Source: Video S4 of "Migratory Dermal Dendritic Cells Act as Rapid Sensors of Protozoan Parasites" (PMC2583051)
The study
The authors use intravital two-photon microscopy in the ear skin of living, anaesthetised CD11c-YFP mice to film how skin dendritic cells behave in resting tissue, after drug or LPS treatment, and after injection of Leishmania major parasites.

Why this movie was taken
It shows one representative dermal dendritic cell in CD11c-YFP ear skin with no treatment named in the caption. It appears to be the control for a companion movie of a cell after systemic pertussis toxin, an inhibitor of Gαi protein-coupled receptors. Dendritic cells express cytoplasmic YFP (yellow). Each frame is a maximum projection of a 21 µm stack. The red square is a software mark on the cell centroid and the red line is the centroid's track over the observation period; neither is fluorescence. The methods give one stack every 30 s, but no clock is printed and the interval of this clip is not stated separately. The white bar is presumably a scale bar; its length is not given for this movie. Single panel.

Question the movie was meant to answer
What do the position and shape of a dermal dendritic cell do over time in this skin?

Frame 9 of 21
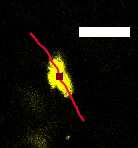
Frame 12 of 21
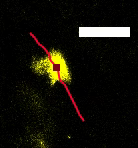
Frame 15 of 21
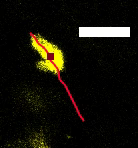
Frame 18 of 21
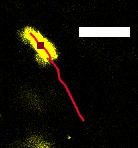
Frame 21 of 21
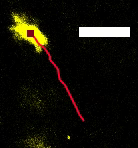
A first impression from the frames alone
Lateral protrusions repeatedly arise on one flank while the other stays smooth. Seen: from frame 9 on, the rear shoulder and spur, the large flank lobe (10-15), the rear-flank bulge (18-20) and the dim side lobe of the front (19-20) all lie on the same side. The opposite flank stays smooth and convex, even as the body bends in 14-19. Earlier frames are less one-sided (a shoulder on the other side in 5-6, prongs on both sides in 7-8). Inference: the smooth side may be pressed against a barrier such as a collagen bundle or vessel, so the cell would be following a contact and protruding only into open tissue. A cue from that side or an internal asymmetry are alternatives.

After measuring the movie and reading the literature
Skin dendritic cell bulges mostly on one side
While crawling through resting mouse skin, one dendritic cell put out its three or four side bulges on one flank for about five minutes while the other edge stayed smooth; some other cells are as one-sided, and why this happens cannot be told from the movie.

What cannot be tested comes first: this clip shows no collagen, vessels or depth, so the cause of the one-sidedness is untested.

What is seen, in one cell: for eight frames the crawling dendritic cell is about equally uneven on both flanks. From frame 10 its three or four side bulges lie on the flank facing the dim neighbours. Concave area peaks at 153 px on that side against 19, and new area after frame 10 is 781 px against 199. The smooth edge holds its line in the tissue, varying by 1.0 px against 3.2 px, in 20 of 20 positions. Threshold and drift do not explain it. Against it: frame 9 is balanced on one measure, frame 16 is symmetric, the front flared to the smooth side between frames 9 and 10, and about the cell's own axis the bias weakens to a net 8 of 12 frames.

How unusual is it? With the same measure, 12 of 17 other tracks are at least as one-sided: 3 of 6 resting, 1 of 1 after pertussis toxin, 8 of 10 after LPS. Most are slow and bent; among resting cells that moved at least two cell sizes only 1 of 3 qualifies. A correlated random series gives such a run in 20-56% of movies. So one-sidedness alone is ordinary. The steady edge in a moving cell is less so: no match in 7 fast windows of Video S3.

Is a barrier there? In Video S3 the smooth side faced slightly more collagen signal in 6 of 6 tracks (p=0.013), but this is one field, chosen after the fact, and smaller at high thresholds. Neither LPS movie repeats it (p=0.07-0.22 and 0.60-0.86), though those cells are slowed or arrested. Contact on one side remains possible, not shown.

The paper prints this cell in Fig 4A, with the left lobes visible and unremarked. It calls the cells amoeboid and speculates that collagen orients them. Figs 2-4, S1, S2 and S5 were checked; none measures protrusion side. The nearest paper opened, PMC7265309, already shows dendritic cells sending and retracting lateral exploratory protrusions. What is left is a same-side sequence in a single cell.

Verdict: real in this cell, most likely ordinary exploratory protrusion with a few-minute memory (about 0.55), with one-sided contact the main rival (about 0.28). The deciding test is 3D imaging of collagen and vessels around many resting, fast cells, scoring independent protrusions instead of frames.

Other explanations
1) Contact with a structure on the smooth side (first reader's idea), about 0.28, untested in S4 (no SHG, no vessels). For: steady right edge in 20/20 bins; in S3 the smooth side faces more SHG: +8.4 grey levels of about 82, 6/6 tracks, random-shift p=0.013 at threshold 60; +9.5, 5/6, p=0.010 at 40; +4.4, 5/6, p=0.049 at 90. Against: one field, two tracks may be one cell, largest track gives much of it (5.6 without it), post hoc, falls to +2.5 at threshold 110. S6 p=0.22, 0.07, 0.14 and S7 p=0.80, 0.86, 0.60 do not repeat it, S7 leaning the other way at two of three thresholds; these are LPS cells, so a poor replication. A cell following its own front also leaves one edge on a line. 2) Cue on the left (dim neighbours), about 0.10. For: left haze slightly brighter. Against: the net lateral shift is near zero, lobes retract, no cue is imaged. 3) Projection or display effect, about 0.07. Against: threshold-robust, no drift. Unresolved: z is collapsed, so protrusions above or below, or hidden over the body, are missed.

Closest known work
Nearest opened: PMC7265309 (passages): dendritic cells in pillar mazes and collagen make transient lateral protrusions exploring other gaps, retracted as the MTOC passes. Same: retracted side lobes of an advancing DC. Left as new: only that in one resting dermal DC in vivo the lobes fell on one flank with a steady opposite edge. PMC2668753 (passages): Dictyostelium split pseudopods alternate sides about 3:1, de novo ones have no side bias; different cell, no tissue. PMC5614560 (passages): HL-60 cells in collagen make more, larger pseudopods when turning. Abstracts only, not opened: PMC12307229, PMC7393769. No paper on side-biased lateral protrusion of dermal DCs was found in my searches, which cover open PMC titles and abstracts only.

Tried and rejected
Thresholds 30/50/100: sign pattern holds. Own-axis measure: weaker, 8 of 12. My first submission said S3 cells were longer and stronger and that unequal edge steadiness up to 4.6 occurred in several cells: too wide. It compared S3 on its own axis with this cell on the fixed axis; the matched rerun gives 3 of 6, and edge ratios >=3.2 occur in 1 of 6 tracks (3 of 25 windows). It also said S5 was only viewed; now measured: strongly one-sided early (12 of 12, 0.30), with windows as low as 4 of 12 later. SHG: checks positive in S3; a check, which deleted white pixels, reversed the S3 sign. Probable reason (inferred): white = YFP plus bright SHG, so deletion bites holes where collagen is bright; a check is not used. A check (no deletion) is positive but shrinks at high threshold; a check fails to repeat in S6 and S7.

